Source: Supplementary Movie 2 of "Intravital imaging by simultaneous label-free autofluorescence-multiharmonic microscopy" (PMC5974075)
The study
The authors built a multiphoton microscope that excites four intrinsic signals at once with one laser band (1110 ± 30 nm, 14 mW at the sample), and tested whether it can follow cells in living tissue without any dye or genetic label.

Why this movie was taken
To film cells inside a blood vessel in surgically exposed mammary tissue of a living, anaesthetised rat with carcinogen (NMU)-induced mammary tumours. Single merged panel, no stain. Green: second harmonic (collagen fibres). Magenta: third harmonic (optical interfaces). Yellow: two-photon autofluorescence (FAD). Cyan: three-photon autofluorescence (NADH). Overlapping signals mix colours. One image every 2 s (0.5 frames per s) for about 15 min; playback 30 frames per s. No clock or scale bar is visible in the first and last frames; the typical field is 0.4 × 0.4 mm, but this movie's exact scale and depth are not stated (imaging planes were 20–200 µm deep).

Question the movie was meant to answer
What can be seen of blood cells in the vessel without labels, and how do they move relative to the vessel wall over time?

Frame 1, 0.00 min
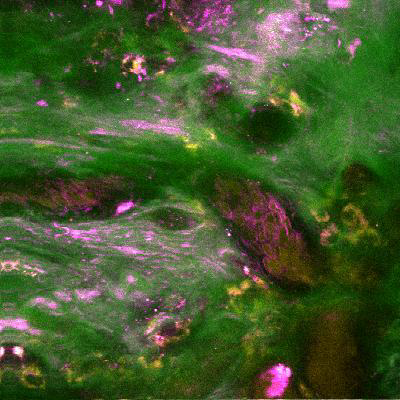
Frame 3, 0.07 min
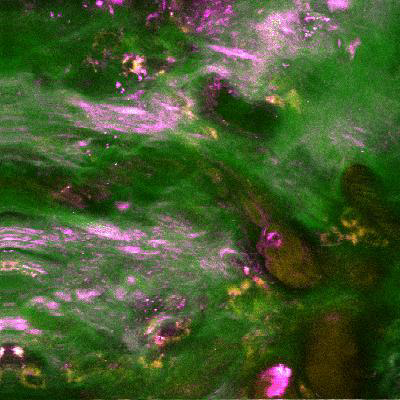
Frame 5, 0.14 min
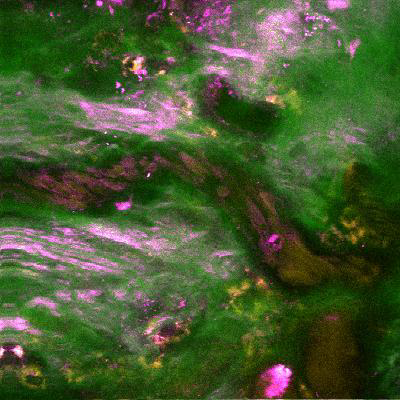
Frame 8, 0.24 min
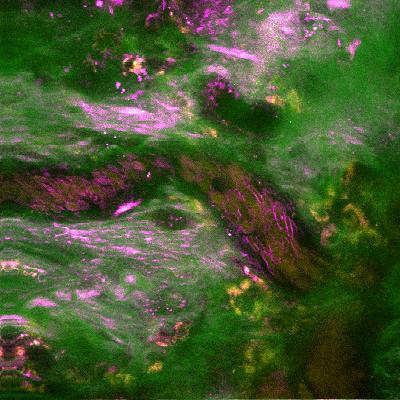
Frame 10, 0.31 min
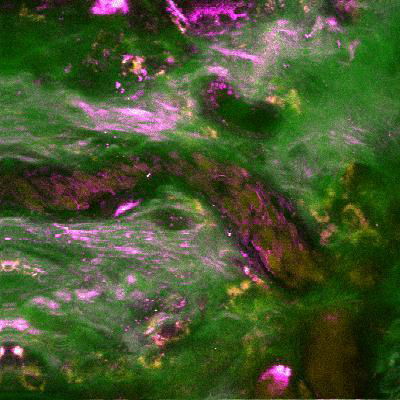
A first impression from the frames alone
Third-harmonic bodies appear or enlarge at separate sites within the same 15 min. Seen: the granular ball above the vessel, the capped oval, the body in the FAD-range oval, the rod and small later spots all gain third-harmonic structure, with different onsets (first minute, about 2, 5 and 8 min). Over the same time some FAD-bright stromal cells fade, so the field does not simply brighten. Inference: staggered onsets could mean recruitment of granular leukocytes in a swarm-like response to exposure, surgery or the tumour environment. The notes mention third-harmonic-rich cells clustering beside vessels over 70 min in another movie of this study. Slow non-uniform focal drift competes strongly, especially after 10 min.

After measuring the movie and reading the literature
Bright bodies emerge beside a vessel, cause unresolved
Five third-harmonic-bright bodies around one rat mammary vessel come into view or brighten one after another over 15 minutes, but the image plane drifts over the same time and two bodies tested hold their internal pattern, so this is not good evidence of swarming immune cells, although one ball has contents that keep changing.

What cannot be tested comes first: this is one field in one animal, without z-stack, low-dose control or cell marker. Cause therefore stays inferred.

The first reader is right about what is seen. Five of five named bodies around the vessel gain third-harmonic signal in sequence: the bottom oval is half-risen at 0.8 min, a cap on a brown oval at 2.8, a rod and a right-edge spot at 8-10, and a granular ball, present from the start, at 12.2. The cap's outline grows from 65 to 1061 pixels. They belong to a wider turnover: 52 patches are gained and 26 lost between the first and last 28 frames, against 3 and 0 between the first two such blocks.

Recruitment of leukocytes to several sites is not supported. I saw no cells arriving, although I did not track cells; the rod starts as two faint spots that sharpen and merge. Cap and rod keep their lobule pattern over two minutes about as well as stroma (0.76-0.86 against 0.82-0.86). Movie 4, tried as a motile control, failed: its collagen loses pattern about as much as its cell clusters.

The image plane changes too. Similarity of the resting plane to the first minute falls to about 0.65. Rod and edge spot follow that fall closely and remain absent from the breathing-stroke plane; in the rows of three bodies, the late stroke plane comes to resemble the early resting plane. Bodies lying at different depths would then appear in turn. I give drift 55% as the main cause. The excess of gains over losses counts against simple drift.

Two bodies stand apart. The cap rose about tenfold while its neighbouring stroke-plane landmarks did not move toward the resting plane (0.47 to 0.46 by frame 127). Local growth is plausible, perhaps a clot or a laser effect, but an out-of-focus tail and a falling resting-plane match prevent proof. The ball alone changes texture fast: 0.58-0.67 at 24 s and 0.23-0.46 at 2 min, with stroma in the same rows near 0.85. Moving contents are as likely as not; their identity is unknown.

The paper discusses only red cells and one rolling neutrophil here; Fig. 3a shows two of the bodies without comment. Its swarm is another movie, for which the authors think surgery or laser unlikely. A spot growing in place in Movie 3 resembles published fluorescence growth under scanning, but was not shown to be damage. As evidence for swarming, interest is low.

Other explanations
1. Multi-site leukocyte recruitment or swarm (about 10%). For: the same study reports swarming elsewhere; neutrophils are third-harmonic-bright; surgery can recruit them; gains exceed losses. Against: in the 2 of 5 bodies with a usable persistence test besides the ball (cap, rod) lobules hold position; no arriving cells were noticed by eye in the montages, but no cell tracking was done and 2 s frames with breathing could hide some. The motility control failed: Movie 4 clusters 0.54-0.77 at 2 min, its static collagen 0.54-0.67.
2. Moving contents in the ball (1 of 5; about 50% for this body). For: texture turns over in tens of seconds beside stable stroma. Against: a small granular body may be re-sectioned by residual depth change despite matched surroundings. It was present from the first minute, so it is not a new arrival.
3. Clot or aggregate growing in a vessel lumen (cap only, about 20%). For: lumen hue like the distal main vessel (R,G,B 50,41,2 against about 54,43,14), growth at the edge, fixed lobules. Against: flow not resolved in the oval; drift.
4. Laser-induced change (about 15%). For: the cap turns orange (green 59 to 122 while blue levels then falls 196 to 124); the Movie 3 spot; rising autofluorescence is a published damage marker. Against: authors consider damage unlikely from control animals; no dose series; saturation and colour mixing.

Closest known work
PMC5974075 (source, opened): nearest. Same instrument and tumour model; third-harmonic-bright leukocytes cluster over 50-70 min with 16 tracked cells. Here five bodies in a 15 min movie, no tracked arrivals and a drifting plane. Left as new: only the unproved growth of one cap and texture turnover in one ball.
PMC4208781 (opened, passages): serial multiphoton scanning makes fluorescent spots that grow in number and size, also in living mouse brain. Same: brightening in place under scanning. Differs: laser, tissue, no third harmonic.
PMC10939229 (opened, passages): later compact SLAM system from the same group with inline photodamage monitoring; no comparable bodies in the passages read.
PMC7372224 and PMC5109028 (search abstracts only, not opened): neutrophil swarms in damaged tissue; leukocyte typing by third harmonic.

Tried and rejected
Whole-frame phase matching: rows are scanned at different breathing phases, so row-local landmarks were used. Stroke-plane test as a clean refutation of drift: weakened by the roughly 10% out-of-focus tail. Gain/loss balance as a test of drift: losses are many, as drift needs, but gains are twice as many, so it is mixed. Movie 4 as motility control: failed, its static collagen decorrelates about as much as clusters. Frame-edge overexposure: several bodies lie near edges, the ball does not, and no dose data exist. Uniform brightening: rejected, some structures fade.

